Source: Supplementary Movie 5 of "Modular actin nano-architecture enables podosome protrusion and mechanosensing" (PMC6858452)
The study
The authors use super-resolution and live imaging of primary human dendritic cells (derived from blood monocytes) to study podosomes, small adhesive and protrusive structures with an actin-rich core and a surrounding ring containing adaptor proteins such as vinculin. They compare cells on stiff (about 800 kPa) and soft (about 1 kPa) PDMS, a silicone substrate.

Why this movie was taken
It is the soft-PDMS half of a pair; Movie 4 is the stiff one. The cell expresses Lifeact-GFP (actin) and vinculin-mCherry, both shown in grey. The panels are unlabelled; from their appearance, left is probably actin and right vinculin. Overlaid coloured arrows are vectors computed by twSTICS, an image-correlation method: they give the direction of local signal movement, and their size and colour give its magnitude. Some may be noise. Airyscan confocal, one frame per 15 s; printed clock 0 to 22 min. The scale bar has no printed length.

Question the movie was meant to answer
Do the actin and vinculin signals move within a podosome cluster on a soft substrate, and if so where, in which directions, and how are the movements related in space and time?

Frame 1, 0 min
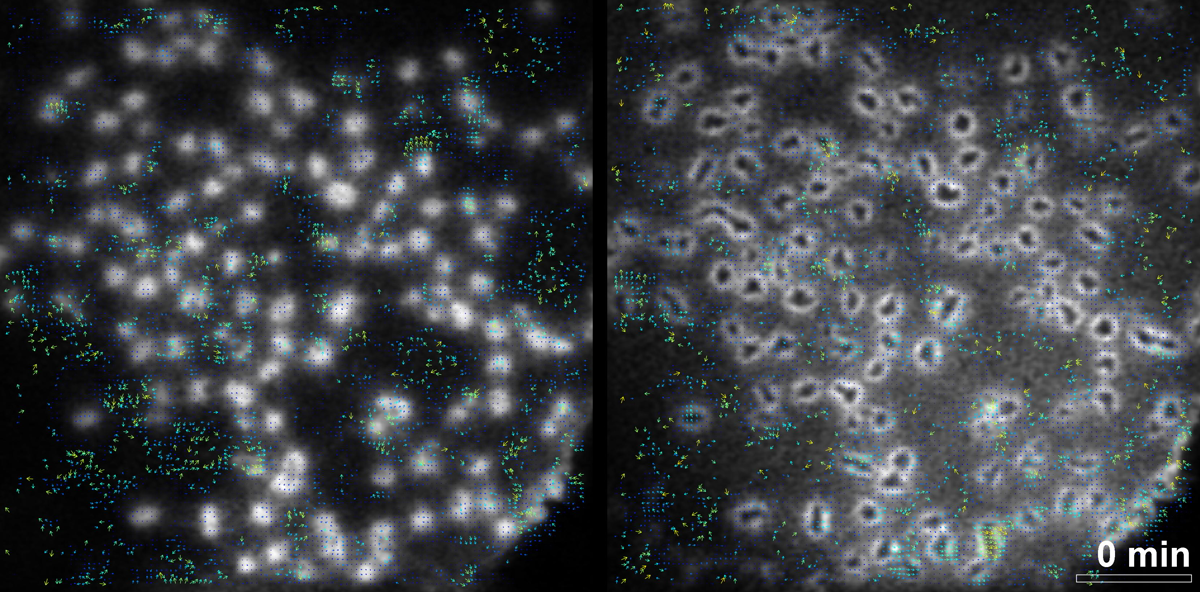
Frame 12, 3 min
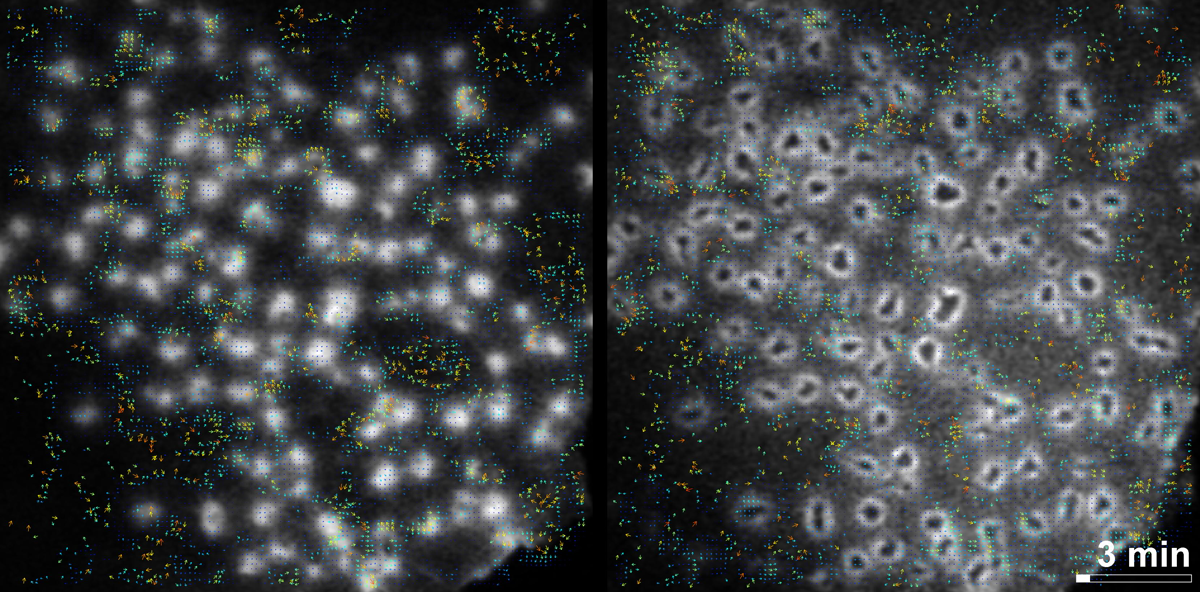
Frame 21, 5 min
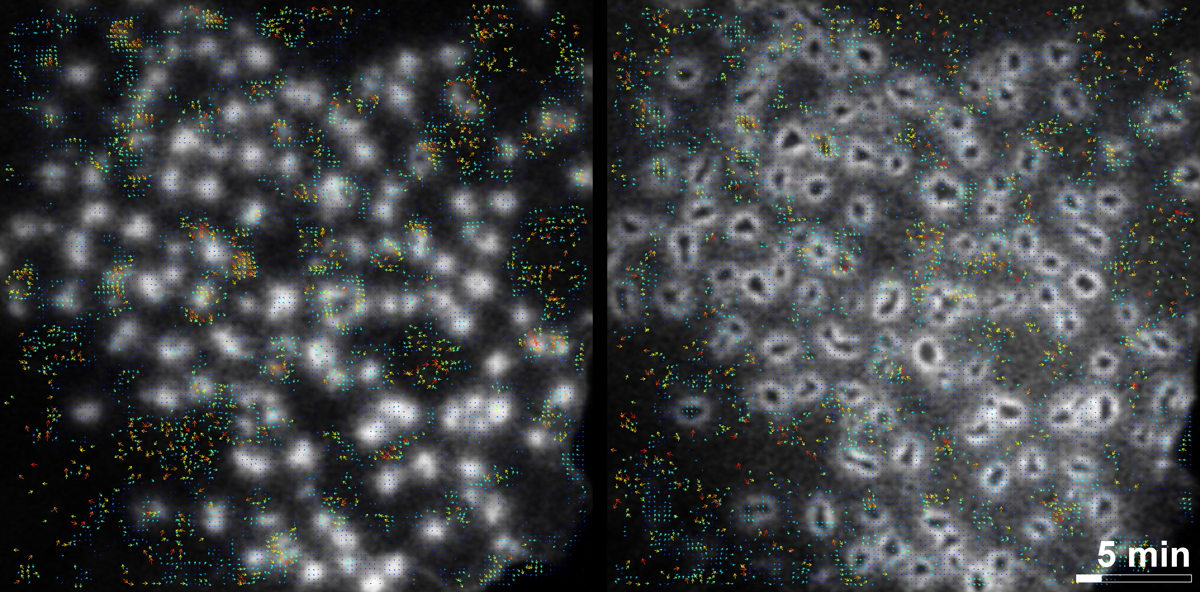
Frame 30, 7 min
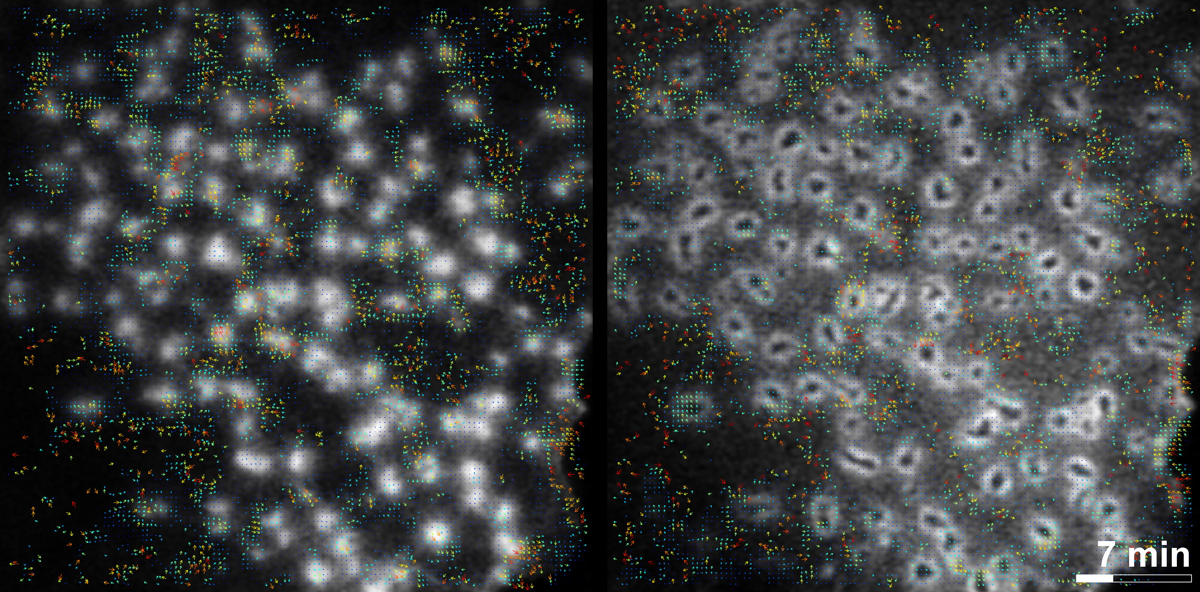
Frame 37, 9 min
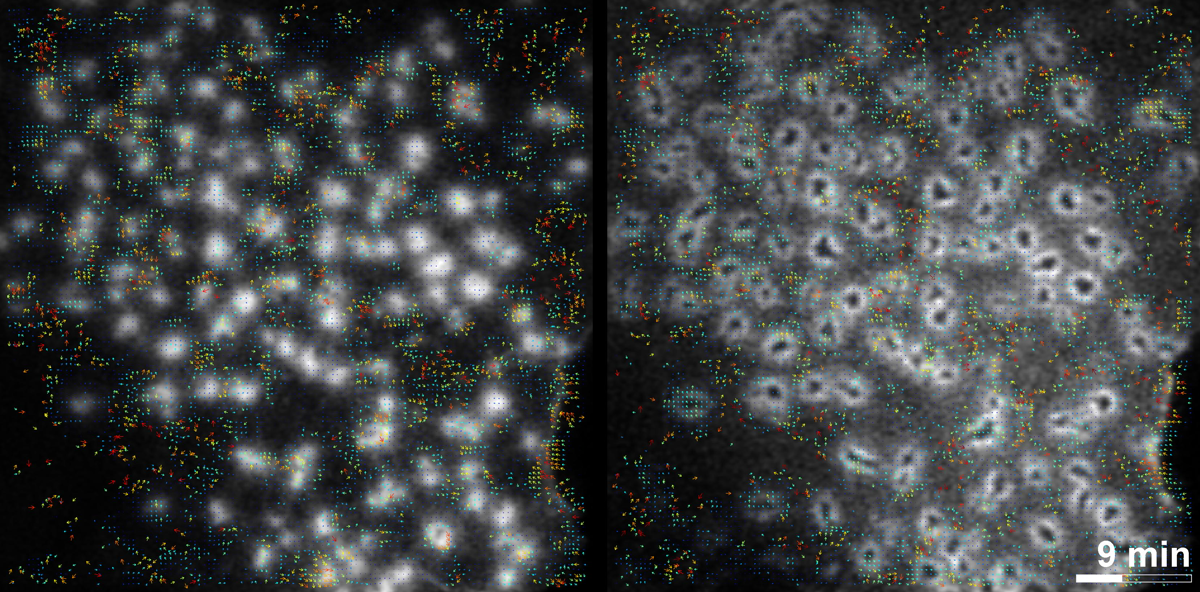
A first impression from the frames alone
An isolated podosome stays in one place for most of the movie, far longer than cluster podosomes. A weak core with a faint vinculin ring is visible at nearly the same isolated place in most sheets from 0 min to roughly 15-20 min, while cluster cores are followed for a median of only about 4 min. Its ring carries noticeable vinculin vectors around 7-11 min, yet it does not leave. Inference: without neighbours a podosome may turn over more slowly, either because no lateral actomyosin links pull on it or because it does not merge or split. A tracking bias is possible, since crowded cores are harder to follow.

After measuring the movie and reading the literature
Lone podosome persists; slower turnover remains unproven
A podosome sitting apart from its cluster lasts the whole 25-minute recording, but about one crowded podosome in five is also tracked to the end, crowding alone makes tracking fail, and with only 8-9 isolated podosomes in two cells it cannot be told whether isolation slows turnover.

A podosome that sits apart from the main cluster in a dendritic cell on soft silicone survives the whole recording. In the arrow-free Movie 3, which shows the same cell, its actin core and vinculin ring are present in 100 of 100 frames, 25 minutes. The core dims to about half near 15 minutes, recovers, and at times lengthens or briefly doubles. It creeps about 0.9 micrometres, typical of long-lived cores here. The sighting is sound.

The contrast with the cluster is weaker than it looked. A fine tracker cuts this same podosome into pieces of 9 and 16 minutes, against a 7.5-minute median for all cores. A tracker that tolerates brief splitting holds it for 25 minutes, but also holds 23 of the other 119 starting cores to the end. Long life is not special to the lone one.

Does crowding merely defeat the tracker? Copies of the lone podosome's history were followed for 25 minutes in empty background but for medians of only 3.75 to 14.6 minutes beside neighbours. With brightness matched to real cores, 45 of 96 copies in the soft cell were followed to the end. Tracking loss is therefore large. It is not everything: in the soft cell these never-dying copies outlasted real cores, clearly in two of four spacing bins, and likewise in two of four bins in the stiff cell. Clustered cores therefore also turn over, split or merge in earnest. This corrected my first conclusion that the contrast was wholly an artefact.

Is isolation the reason? Across the two cells, isolated cores reached the end in 3 of 8 cases from the first frame, against 35 of 189 others (p=0.18), and in 6 of 9 against 55 of 186 from frame 34 (p=0.028, uncorrected and not independent). The stiff cell has one lone core lasting 25 minutes, but its lifetimes do not rise with spacing in the starting cohort. Faint lone satellites disappear within two minutes, so isolation is not sufficient and maturity may matter. Two cells cannot decide this.

The paper does not report lifetime against isolation in the text searched or the figures opened (Figs 6 and 7; Supplementary Figs 6, 10, 13, 14). It mentions stable podosomes and shows them for 180 seconds. The nearest work I opened found mouse cores lasting about 196 seconds at longer-lived integrin sites.

Persistence is seen. Slower turnover in isolation is possible, not shown. Missing actomyosin links or absent merging as its cause are untested.

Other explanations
(a) Isolation slows turnover (about 30%). For: three lone mature cores last the full movie (soft x57,y279 and x96,y343; stiff x172,y354); pooled 3 of 8 versus 35 of 189, and 6 of 9 versus 55 of 186; the soft frame-1 cohort shows life rising with spacing, 6.9, 11.9, 16.9 min. Against: frame-1 difference p=0.18 and 5 of 8 isolated cores are lost; stiff frame-1 lifetimes do not rise with spacing (11.75, 9.1, 9.75, 10.4 min); isolated cores are also the easiest to follow. (b) Entirely a tracking artefact (about 5%): I first favoured this; weakened by the brightness-matched control. (c) Maturity or brightness sets lifetime; may coexist with the others. For: lifetime against core contrast rho 0.46-0.54; faint satellites vanish by frame 8. Against: bright cores are easier to detect, and this lone core is dim. (d) Repeated vanishing and re-formation: under 5% for this core; not excluded for some full cluster tracks. (e) Drift, bleaching, repeated frames: registration shift 0 px, steady panel means, no repeated frames. Mechanisms (actomyosin links; no merging or splitting) are untested; this core itself lengthens and briefly doubles.

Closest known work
Nearest, opened by keyword: PMC4179490: mouse dendritic-cell actin cores live 196±23 s, beta-2 integrin arrays outlast them, about 17% of sites host returning cores. Same: short core lifetimes and persistent sites. Differs: mouse cells, integrin label, no spacing or isolation test in the passages read; here the core itself never disappears. PMC5062568 (opened): neighbouring podosomes fluctuate together, distant pairs do not; clusters move by forming and dissolving podosomes. Differs: coupling, not lifetime. PMC10202956 (opened by keyword): model of oscillation and diffusive coupling; no isolated-podosome lifetime in passages read. PMC6858452: source. PMC5802837 (podosome turnover, LSP1): seen in search only, not opened. Left as new: one lone podosome lasting 25 min, plus a weak, unproven link between isolation and persistence. Five searches showed no title or opening reporting this; limited search.

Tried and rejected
Fine tracking as a lifetime measure: it breaks the lone podosome itself, and its ghost test fails the positive control (9.25 min in empty background). Third-neighbour spacing: pooled tracks showed no rise with isolation (widest bin 3.75 min soft, 6.5 min stiff), contaminated by fragments. 'Artefact explains everything': my first conclusion, from unmatched-brightness copies in one cell; withdrawn after the brightness-matched test in both cells. Isolation judged at a single frame: gives 2 of 10 versus 37 of 187 (frame 1) and 5 of 8 versus 57 of 187 (frame 34), but misclassifies this podosome because of a faint satellite; replaced by a 9-frame median. Movie 5 pixels avoided because arrows cover the signal. Unusual immobility rejected.

